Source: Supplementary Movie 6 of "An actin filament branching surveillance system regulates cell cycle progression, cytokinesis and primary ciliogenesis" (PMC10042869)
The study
The authors deplete OFD1, a protein found at centrioles and centriolar satellites, from cultured human cells by RNA interference, and test how normal and oncogene-transformed cells then progress through the cell cycle.

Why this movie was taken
It is the control for a matching film of OFD1-depleted cells. The cells are RPE1/TAg: human hTERT-RPE1 cells stably transformed with SV40 T antigen, here transfected with control (non-targeting) siRNA. Single panel, greyscale phase-contrast time-lapse with a 10x objective; no fluorescent marker is visible in the frames supplied, so brightness reflects phase-contrast optics, not a labelled protein. Cells were kept at 37 °C in CO2-independent medium. Images were taken every 10 min; the printed clock runs from 0 to 540 min over 55 frames. No scale bar is visible in the first and last frames.

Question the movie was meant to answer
How do control transformed cells behave over time, in particular if and when they divide, and how long does each division take?

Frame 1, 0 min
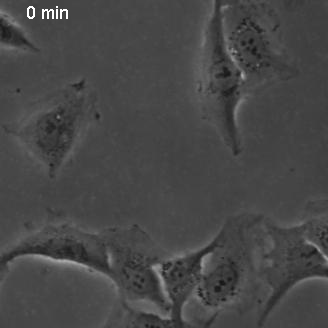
These are RPE1 cells, human retinal pigment epithelial cells immortalised with telomerase and then transformed by SV40 T antigen. T antigen is known to disable p53 and the Rb family, so the cells enter S phase with weakened checkpoints. The control siRNA should leave OFD1 in place at the centrioles and satellites, which makes this the baseline for how often and how fast these cells divide. Division should be readable without a label: in other adherent cells, entry into mitosis dismantles most focal adhesions, while cortical actomyosin and osmotic pressure round the cell up. A thicker, rounder cell turns bright in phase contrast, then a furrow splits it and the daughters respread.

At the start, every cell I can judge is in interphase. The cells lie flat on the substrate, several with thin lamellae and tapering tails that suggest crawling, and their nuclei hold dark nucleoli, which normally disassemble as mitosis begins. Dark granules ring some nuclei, probably lysosomes or lipid droplets. Cells in the lower group touch or overlap, while others sit apart with open substrate around them. None is rounded or furrowed. Phase contrast cannot separate G1, S and G2, so which cell will divide first can't be told yet.

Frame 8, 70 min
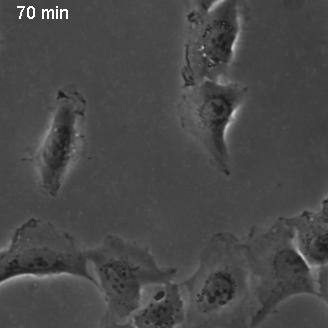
No cell has divided in the first 70 minutes, and most of the activity is migration. The lower cells push broad lamellae into the open substrate, with dark, changing edges that suggest ruffling, probably driven by Arp2/3-branched actin. A small cell among them withdraws its long process and compacts. In the upper pair, the spindle-shaped cell pulls back its process beside its granular neighbour and shortens. The neighbour shifts across above it and ruffles on its outer side, so the two slide past each other while staying close.

The isolated cell stays broadly spread until about 50 min, then narrows within 10 minutes, leaving fine side threads that are probably retraction fibres. RhoA-driven myosin contraction could produce this, either as a crawling cell's retraction or as the start of mitotic rounding. It is still elongated, so it cannot be called mitotic. Nucleoli persist in several other cells, which supports interphase for them.

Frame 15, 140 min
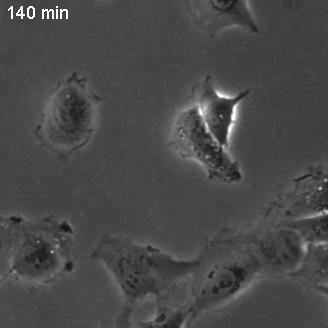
No cell divides in this interval either, and the isolated cell's narrowing now looks like a migratory contraction. It widens again by 90 min, compacts briefly at 130 min, then respreads with a ruffled rim and never becomes a bright sphere. A cell entering mitosis would be expected to keep rounding, so alternating Rac-driven spreading and RhoA-driven contraction fits better, though neither was measured.

In the upper pair, the granular cell crawls along its neighbour's flank, has freed its rear by 120 min, and pushes a ruffling front past the neighbour's tip. The neighbour draws its broad lamella in and becomes compact, with bright concave edges suggesting thickening under tension. Its once-clear nucleolus is harder to see. That could precede mitosis, but thickening alone could hide it and the cell remains angular.

In the lower group, the leftmost cell has parted from its neighbour by 120 min, then ruffles toward the gap. Contact release is clear, but this return argues against simple contact repulsion.

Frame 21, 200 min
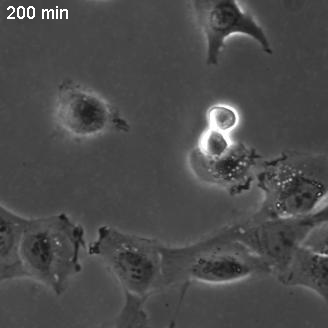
The first division occurs here, in the compact, angular cell of the upper pair, so its thickening at 140 min was probably early mitotic rounding. It withdraws its processes from 150 min and is a smooth, bright, slightly elongated body by 170 min. It stays undivided at 180 min, when the spindle is presumably aligning chromosomes and satisfying its checkpoint. By 190 min a furrow has made two daughters, so anaphase and most of furrow ingression, normally driven by a RhoA-dependent actomyosin ring, fit within about 10 minutes. Rounding to cleavage takes roughly 20–30 minutes, which suggests an unhindered mitosis. The daughters lie along the mother's long axis, as expected if cell shape and adhesion guided the spindle. At 200 min they remain bright and touching, one turning angular, perhaps beginning to respread; abscission cannot be judged.

The granular neighbour stays in contact while ruffling toward a lower-group cell, whose ruffles nearly meet its own. The isolated cell still alternates between spreading and contraction without rounding up.

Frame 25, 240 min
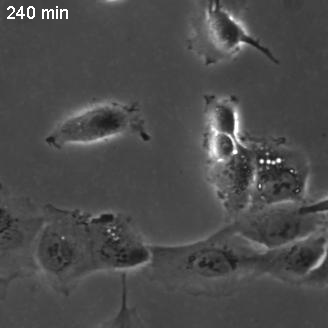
The two daughters are leaving mitosis, with respreading starting only at about 230 min, some 40 minutes after the furrow was first seen. Both are round and bright through 220 min, so the angular outline I noted at 200 min was not lasting respreading. The daughter farther from the granular neighbour then puts out dark ruffles and is flatter by 240 min, while its sister stays rounder. Falling Cdk1 activity normally lets cells rebuild adhesions and protrude. The far daughter's open substrate may explain its lead. They still touch, so abscission remains unresolved.

Elsewhere, the granular neighbour and the lower-group cell meet at about 210 min and form a lasting border. Their ruffles disappear there but persist on free edges, as does happen at the leftmost pair's closed gap. This suggests local contact inhibition of protrusion, perhaps with cadherin adhesion. Bright vesicles enlarge in the lower-group cell, possibly macropinosomes from its ruffles. No other cell divides.

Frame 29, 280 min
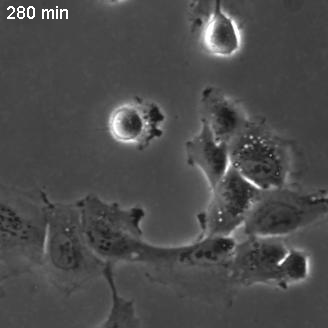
The two daughters complete most of their return to interphase shape. The rounder one loses its bright rim by 250 min, only 10–20 minutes behind its sister, and both are flat and angular by about 260 min, 70 minutes after the furrow appeared, then spread further by 280 min. Both ruffle mainly toward open substrate, which supports contact-biased protrusion, probably Rac- and Arp2/3-driven. They still adjoin, and no midbody can be identified, so abscission remains unresolved.

The isolated cell shortens by 260 min, elongates again at 270 min, then abruptly pulls in its rear to become a bright, nearly round body. Its front keeps ruffling, so strong actomyosin contraction remains as plausible as mitotic entry. The uppermost cell withdraws its broad lamella between 270 and 280 min, leaving a bright teardrop on one process, another candidate for mitotic rounding. Neither has a furrow.

The granular neighbour reaches down to the lower group while the vesicle-rich cell slides up along it. Their shared border brightens and straightens, perhaps because the edges thicken or come under tension.

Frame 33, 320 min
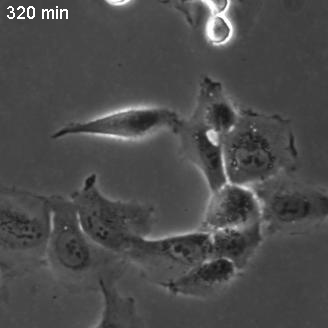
The uppermost cell completes the second division in view, confirming it as the mitotic candidate. It rounds into a smooth oval by 300 min, and two bright spheres separated by a deep furrow replace it at 310 min. Visible rounding to cleavage therefore takes about 30–40 minutes, close to the first division. The daughters again line up along the mother's process, consistent with shape or retained adhesions guiding the spindle. They stay round and joined at 320 min.

The isolated cell was not entering mitosis: by 290 min it protrudes at both ends, then stretches into a spindle whose ruffling front meets an earlier daughter. Its rounding was a reversible contraction, so rounding alone is weak evidence of mitosis here.

The granular neighbour becomes more domed, with brighter borders, possibly early mitotic rounding or simply crowding as the gap beneath it closes. The vesicle-rich cell loses most of its bright vesicles, consistent with macropinosomes shrinking or fusing with lysosomes.

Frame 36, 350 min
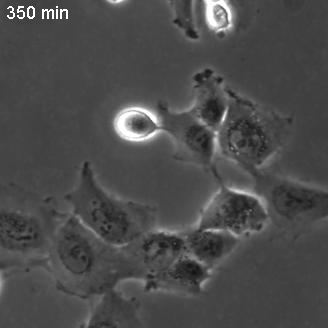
The isolated cell has become the strongest mitotic candidate. It pulls in its long tail between 320 and 340 min and becomes a smooth, very bright teardrop, still tethered by a thin process to an earlier daughter. Unlike its contraction at 280 min, it now lacks a ruffling front, as expected if adhesions are being dismantled and its cortex tightened. It has no furrow, though, and its earlier reversal means mitosis is not yet proven.

The granular neighbour is not rounding for division: it flattens and becomes angular again, favouring crowding or tension over early mitosis. Its contact with the nearest earlier daughter thins to a strand by 350 min as a gap opens between it and the vesicle-rich cell, so the junctions can remodel within about 20 minutes.

The visible uppermost daughter remains thick and bright 40 minutes after its furrow appeared. Its lower outline has been rough since 330 min, and a small dark protrusion stands at its base by 350 min. This could be a first attempt at respreading or blebbing of a cortex still under tension; the body itself has not flattened.

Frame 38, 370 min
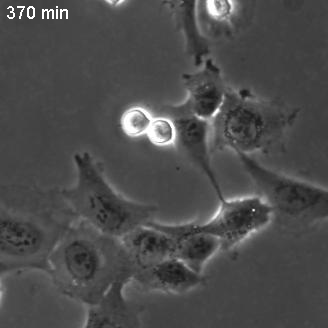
The isolated cell completes the third division in view, so its second rounding was mitotic, unlike its contraction at 280 min. It is still one smooth teardrop at 360 min, but two bright daughters with a deep furrow stand there by 370 min. Anaphase and most of furrow ingression therefore fit within one 10-minute interval, and tail withdrawal to cleavage takes roughly 30–50 minutes, broadly like the earlier divisions. The daughters lie roughly along the tether to the neighbouring earlier daughter, a third case consistent with retained adhesion guiding the spindle.

The visible uppermost daughter is still bright and thick about an hour after its furrow, as it backs partly out of view. A thin, ruffling sheet appears below it, but this could be its own first lamella or a flat neighbour reaching beneath it, so respreading is not established. A nearby process crawls down until its ruffled tip almost meets that of an earlier daughter.

The granular neighbour appears to send a long arm over or between lower-group cells, although their overlap hides where one cell ends. Its strand contact with the other earlier daughter persists and lengthens, suggesting adhesion holding under tension.

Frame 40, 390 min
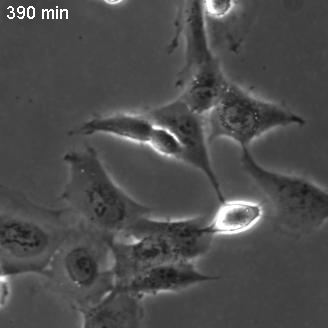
The third pair of daughters leaves mitosis much faster than the first. Both darken and sprout ruffles by 380 min, within 10–20 minutes of furrowing, whereas the first pair waited about 40. They spread at the poles facing away from the cleavage plane, and by 390 min the outer daughter has stretched into a long taper. Retained adhesions may have speeded this, though that is untested. The waist between them persists, so abscission is unresolved.

The granular neighbour now becomes the next mitotic candidate: it compacts by 380 min and is a smooth, bright oval by 390 min, probably from cortical tightening and adhesion loss. It has no furrow and keeps its strand to the earlier daughter. Only a thin dark tail still runs from it into the lower group, where the rest of the arm seen at 370 min stays behind and may belong to another cell.

The descending process meets the other earlier daughter, and ruffles fade where they join, again consistent with contact inhibition.

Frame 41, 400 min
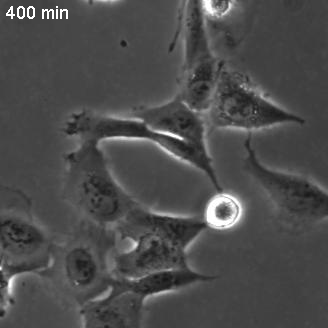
The granular neighbour completes its rounding within 10 minutes, turning from a pointed oval into a nearly perfect, very bright sphere. This strengthens the case for mitosis: as substrate adhesions are lost, cortical actomyosin tension and osmotic pressure probably balance into a sphere. It has no furrow, and phase contrast at this scale cannot show whether its chromosomes are aligned. Its free end draws in and the body shifts toward the two contacts it keeps, with the earlier daughter's strand and a lower-group cell's corner. Both neighbours taper to points there, suggesting that cell–cell adhesions still bear tension while substrate adhesions let go. In HeLa cells, mitotic cells likewise strengthen adhesion to the matrix poorly but adhesion to neighbouring cells more (PMC10104879); adhesion was not measured here.

The third pair, about 30 minutes after its furrow, continues to flatten. The inner daughter elongates along its neighbour, while the outer one broadens a ruffling front and meets an upward-reaching lower-group cell. Ruffles persist at their free tips, again consistent with contact-limited protrusion. A narrow waist remains, leaving abscission unresolved.

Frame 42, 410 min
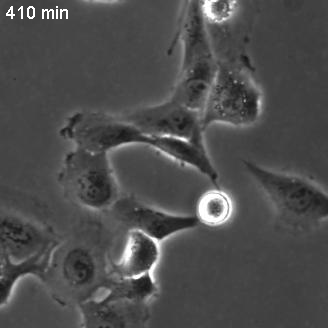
The granular neighbour remains undivided, about 20 minutes after it first became a smooth oval. It is still a bright sphere, as expected before anaphase, although chromosome alignment can't be resolved. Its two contacts persist, but the daughter's strand thins as the sphere moves toward the tapered lower-group cell, perhaps pulled by that cell now that few substrate adhesions resist.

Several other cells contract within the same 10 minutes. In the lower group, a broad cell below the tapered one pulls its body into a compact dome with bright edges, and the spindle-shaped cell beneath it loses its long tail. The vesicle-rich cell, now beside the first pair's daughters, withdraws its long process, leaving a blunt margin. Myosin-driven contraction after adhesion failure would explain this speed; a shared trigger is possible but unproven. The domed lower-group cell could be starting mitotic rounding, yet its irregular, attached outline makes this only tentative.

The outer third-pair daughter broadens its lamella while the waist to its sister persists, so abscission remains unresolved.

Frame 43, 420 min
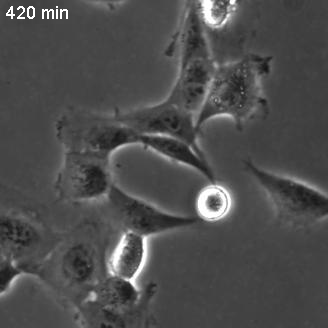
The domed lower-group cell keeps rounding, which makes it the next mitotic candidate. Its dome becomes a narrower, smoother barrel with bright flanks, and the trailing sheet on its inner side is gone. Cortical contraction with loss of substrate adhesion would do this. It stays pinned to neighbours at both ends, which may stop it becoming spherical, and without a furrow a reversible contraction remains possible.

The granular neighbour is still an undivided sphere, about 30 minutes after first becoming a smooth oval. This is near the upper end of the earlier divisions' timing, so it doesn't yet suggest a delay. The sphere now moves away from the lower-group cell, whose tip barely reaches it, while the strand above shortens, so my suggested pull from below no longer explains its motion. Two daughters' processes run together there, so the strand's owner is uncertain.

The vesicle-rich cell turns its blunt margin into ruffling corners separated by concave edges, showing that its withdrawal was a contraction–protrusion cycle.

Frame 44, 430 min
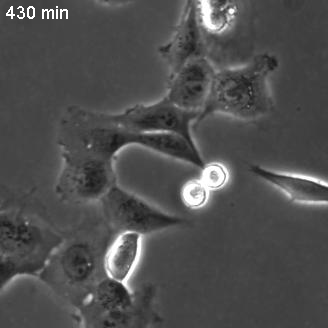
The granular neighbour completes the fourth division in view: the sphere of 420 min is now two similarly sized, bright spheres joined across a deep furrow. Anaphase and most of furrowing again fit within 10 minutes, and smooth oval to cleavage takes about 40 minutes, so its wait as a sphere was not an unusual delay. Neither daughter has begun to spread, and abscission cannot be judged.

One daughter stays at the tip of the processes above while the other has lost the lower-group cell. Those processes shorten as the pair shifts toward them, so tension from above probably moved it. The division axis lies well across these processes, weakening the tether-guidance idea, although the pair may have rotated after cleavage.

The domed lower-group cell becomes a smoother, unfurrowed lens still pinned at both ends, strengthening its mitotic candidacy. Across the open gap, a tapered cell pulls in its thin lamella and thickens, which could be contraction or early rounding.

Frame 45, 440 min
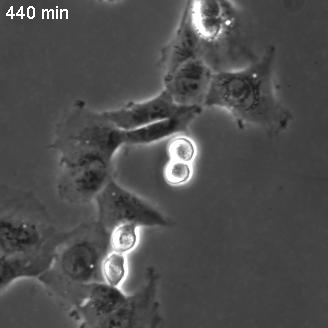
The domed lower-group cell completes the fifth division in view, turning from an unfurrowed lens into two bright, similarly sized daughters within 10 minutes. Its first doming at 410 min precedes visible cleavage by about 30 minutes, within the earlier range. It never became a full sphere, so complete rounding was not needed for timely division here. The daughters lie along the mother's long axis, between the neighbours that had pinned both its ends, and the lower one still tapers to its contact. This fits spindle guidance by shape or retained adhesion, though neither is separable here.

The fourth pair stays round and joined, but moves by about one mother-cell diameter and turns by nearly half a right angle as the processes above shorten sharply. Weakly attached daughters were probably towed by that contraction, so their axis at 430 min may not have recorded the spindle's, and my argument against tether guidance loses force.

The tapered cell across the gap withdraws out of view, leaving its mitotic status unknown.

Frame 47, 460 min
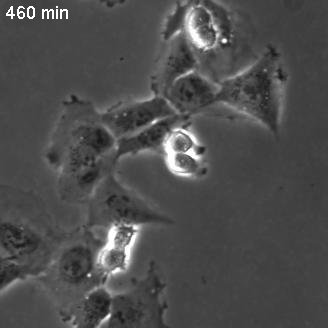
The fourth and fifth pairs of daughters leave mitosis, probably as falling Cdk1 activity lets them reactivate Rac- and Arp2/3-driven protrusion and rebuild adhesions. Both daughters of the fourth pair put out small dark ruffles by 450 min, about 20 minutes after their furrow, and these enlarge by 460 min while the bodies stay thick. Protrusion therefore precedes flattening, and it points to open substrate, away from the processes above. This pair had few visible attachments, which weakens my idea that retained adhesion explained the third pair's fast respreading.

In the fifth pair, the daughters press together and darken by 450 min, then become jagged with short protrusions by 460 min. The lower one pulls away from its neighbour until only a thin strand remains, so cortical tension may still outweigh that contact. Abscission is unresolved in both.

At the top, a bright two-lobed body comes fully back into view. A rounded, bright body has stayed at this place without a break since the second division, so these are probably the second pair, still unspread 150 minutes after their furrow; they were mostly hidden from about 360 to 410 min, so a substitution cannot be excluded. A flat cell with its own nucleus lies beside and below them, so the surrounding sheet is probably that cell's.

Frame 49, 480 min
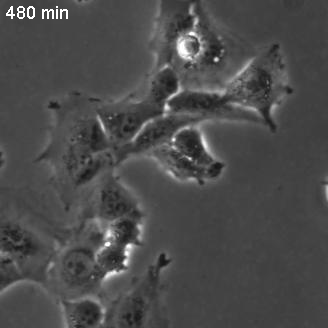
The fourth and fifth pairs now turn early protrusion into real respreading, probably by building new adhesions that pull the cortex flat. In the fourth pair the step is abrupt: both spheres lose their bright rims by 470 min, about 40 minutes after their furrow, and by 480 min they form low, angular bodies with a ruffling corner toward open substrate. The first pair took about 60 minutes to lose its rims. A bright seam still separates these daughters, but no midbody can be identified.

The fifth pair lags, darkening while staying jagged and thicker. Its lower daughter loses its strand to the neighbour below, which retreats, while the cell above draws in its tapered tail.

At the top, one lobe of the probable second pair loses its brightness by 470 min while the other stays round, about 170 minutes after that pair's furrow. If both are its daughters, they leave mitosis very late and unequally. The round one appears to sit over the flat cell, which may limit its access to the substrate. No new furrow forms in view.

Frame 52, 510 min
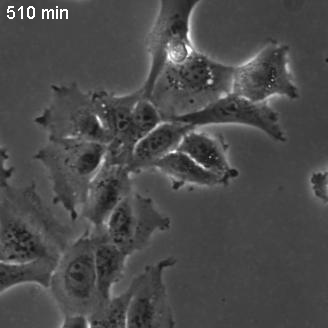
The fifth pair catches up, completing the same return to interphase shape as the fourth, probably through new substrate adhesions and Rac- and Arp2/3-driven protrusion. Both daughters lose their bright margins by 490 min, 50 minutes after their furrow. By 510 min the upper one has a broad ruffling lamella over open substrate, while the lower one has stretched along its neighbour. The fourth pair lies flat, side by side along a lengthening bright seam, with ruffles at free edges. No midbody is visible in either pair.

At the top, the round body shrinks and turns grainy without protruding, so a late-exiting daughter looks less likely; a dying or poorly attached cell is equally plausible. The flat cell beneath it has been withdrawing its upper sheet since about 490 min, and by 510 min this leaves the taut concave edge expected of actomyosin contraction. A spindle-shaped cell below moves its nucleus outward, thinning its rear into a tail, consistent with migration. No new furrow forms in view.

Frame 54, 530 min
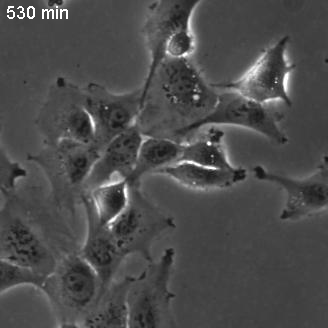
Two interphase cells contract, one abruptly, and either could be starting mitotic rounding. In the middle of the cluster, a cell still elongated and flat at 520 min has thickened by 530 min into a compact diamond with bright, concave edges, pulled to points where it meets its neighbours. The vesicle-rich cell, now the outermost of the upper group, goes more gradually. It peels off the flat cell beside it by 520 min, leaving a thin strand, then replaces its ruffled margin with bare tapered corners. Myosin contraction against a few retained adhesions explains both. The first and fifth mothers went through similar stages, but other cells have reversed, as the vesicle-rich cell itself did after 410 min, so mitosis remains unproven.

The fourth pair, about 100 minutes after its furrow, ruffles at opposite free ends yet keeps its bright seam; abscission is unresolved. A cell entering from open substrate extends a ruffle-tipped process that nearly meets theirs. At the top, the round body darkens but still does not spread, so its fate stays open. No furrow forms.

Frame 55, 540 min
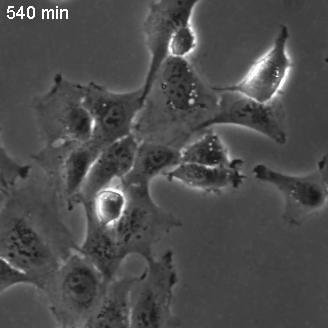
The mid-cluster cell goes from contraction to near-complete rounding within 10 minutes, making it the strongest mitotic candidate as the film ends. Its concave edges become convex and bright, and its pointed corners disappear except for a short contact at one end. That is expected when adhesions let go and cortical tension and osmotic pressure, rather than anchored corners, set the shape. The vesicle-rich outermost cell follows more slowly: it draws in its lower corner and bulges into a smoother barrel, but keeps a long process and the thin strand. Neither has a furrow, so reversal remains possible, especially in the second.

In the fourth pair, the bright seam thins and dims, probably as the daughters' facing edges flatten; abscission remains unresolved. The round body at the top still does not spread.

Overall, five divisions were seen through furrowing, each giving two daughters. Judged by the same landmark, a compact body with a bright rim, cleavage followed in about 30 minutes in four and about 40 in the fourth division, give or take one 10-minute frame. These control cells therefore divide promptly, though asynchronously.

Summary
RPE1/TAg cells alternate between crawling in interphase and brief, rounded mitoses. T antigen is known to disable p53 and Rb-family control. In interphase the cells ruffle toward open substrate and lose ruffles at many contacts, consistent with contact inhibition, probably through local control of Rac and Arp2/3. To divide, a cell withdraws its processes and thickens, as expected when adhesions are dismantled and cortical actomyosin tightens. A furrow then makes two daughters within one 10-minute interval.

No cell divided in the first 180 minutes. Furrows were first seen at 190, 310, 370, 430 and 440 min, in the first upper-pair cell, the uppermost cell, the isolated cell, the granular neighbour and a lower-group cell, each giving two similarly sized daughters. In four pairs the daughters began protruding about 10–40 minutes later and lost their bright rims about 60 (first), 20–30 (third), 40 (fourth) and 50 (fifth) minutes after the furrow. The second pair was partly out of view; the rounded body that stayed in its place never flattened normally and was small and grainy late in the film. Daughters often stayed adjoining, and abscission was never resolved. At 540 min one mid-cluster cell was nearly round and the vesicle-rich cell was thickened, both without furrows.

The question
The control cells divide repeatedly, asynchronously and without obvious mitotic delay. From a compact, bright-rimmed body to visible cleavage took about 30 min in four divisions (furrows at 190, 310, 370 and 440) and about 40 in one (430), each uncertain by about one frame. Earlier process withdrawal adds 10–20 min in some cells. No division seen through furrowing stalled, made more than two daughters or reversed.

The movie answers whether, when and approximately how long, but only partly. Ten-minute sampling and gradual rounding blur the start; without a chromosome marker, nuclear envelope breakdown and anaphase are invisible, and the end of abscission is unseen. Cells enter and leave view, and another bright body stayed at the upper edge from about 290 to 400 min, too little seen to judge, so no division rate or full cycle length follows, and OFD1 is not measured. Frames 150–190, 280–310, 320–370, 390–430 and 410–440 min show it best.

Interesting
First, the isolated cell rounded almost completely at 280 min, respread by 290 min, then divided by 370 min. This was probably a migratory contraction, though a reversed early mitotic entry is possible. The reversal is certain, its cause is not. Imaging cyclin B1, H2B and myosin light chain together would separate these.

Second, daughters respread on different schedules: protrusion began 10–20 minutes after the furrow in the third pair but about 40 in the first, and the body in the second pair's place stayed round for over two hours. Retained adhesions or local space might set this, since that body sat over a flat cell, but the well-isolated fourth pair took only 20 minutes, so confidence is low. A dying daughter is another explanation for the second pair. Micropatterned substrates with paxillin and caspase reporters could test it.

Third, mitotic cells kept thin contacts with neighbours. The fourth pair moved about one cell diameter and turned by nearly half a right angle between 430 and 440 min as nearby processes shortened, and several divisions aligned with contacts or the mother's long axis. Mitotic HeLa cells are known to strengthen adhesion to neighbours while adhering poorly to matrix (PMC10104879). Towing is moderately likely; spindle guidance is speculative. Laser-cutting contacts while imaging spindles and cadherins would distinguish pulling from guidance.

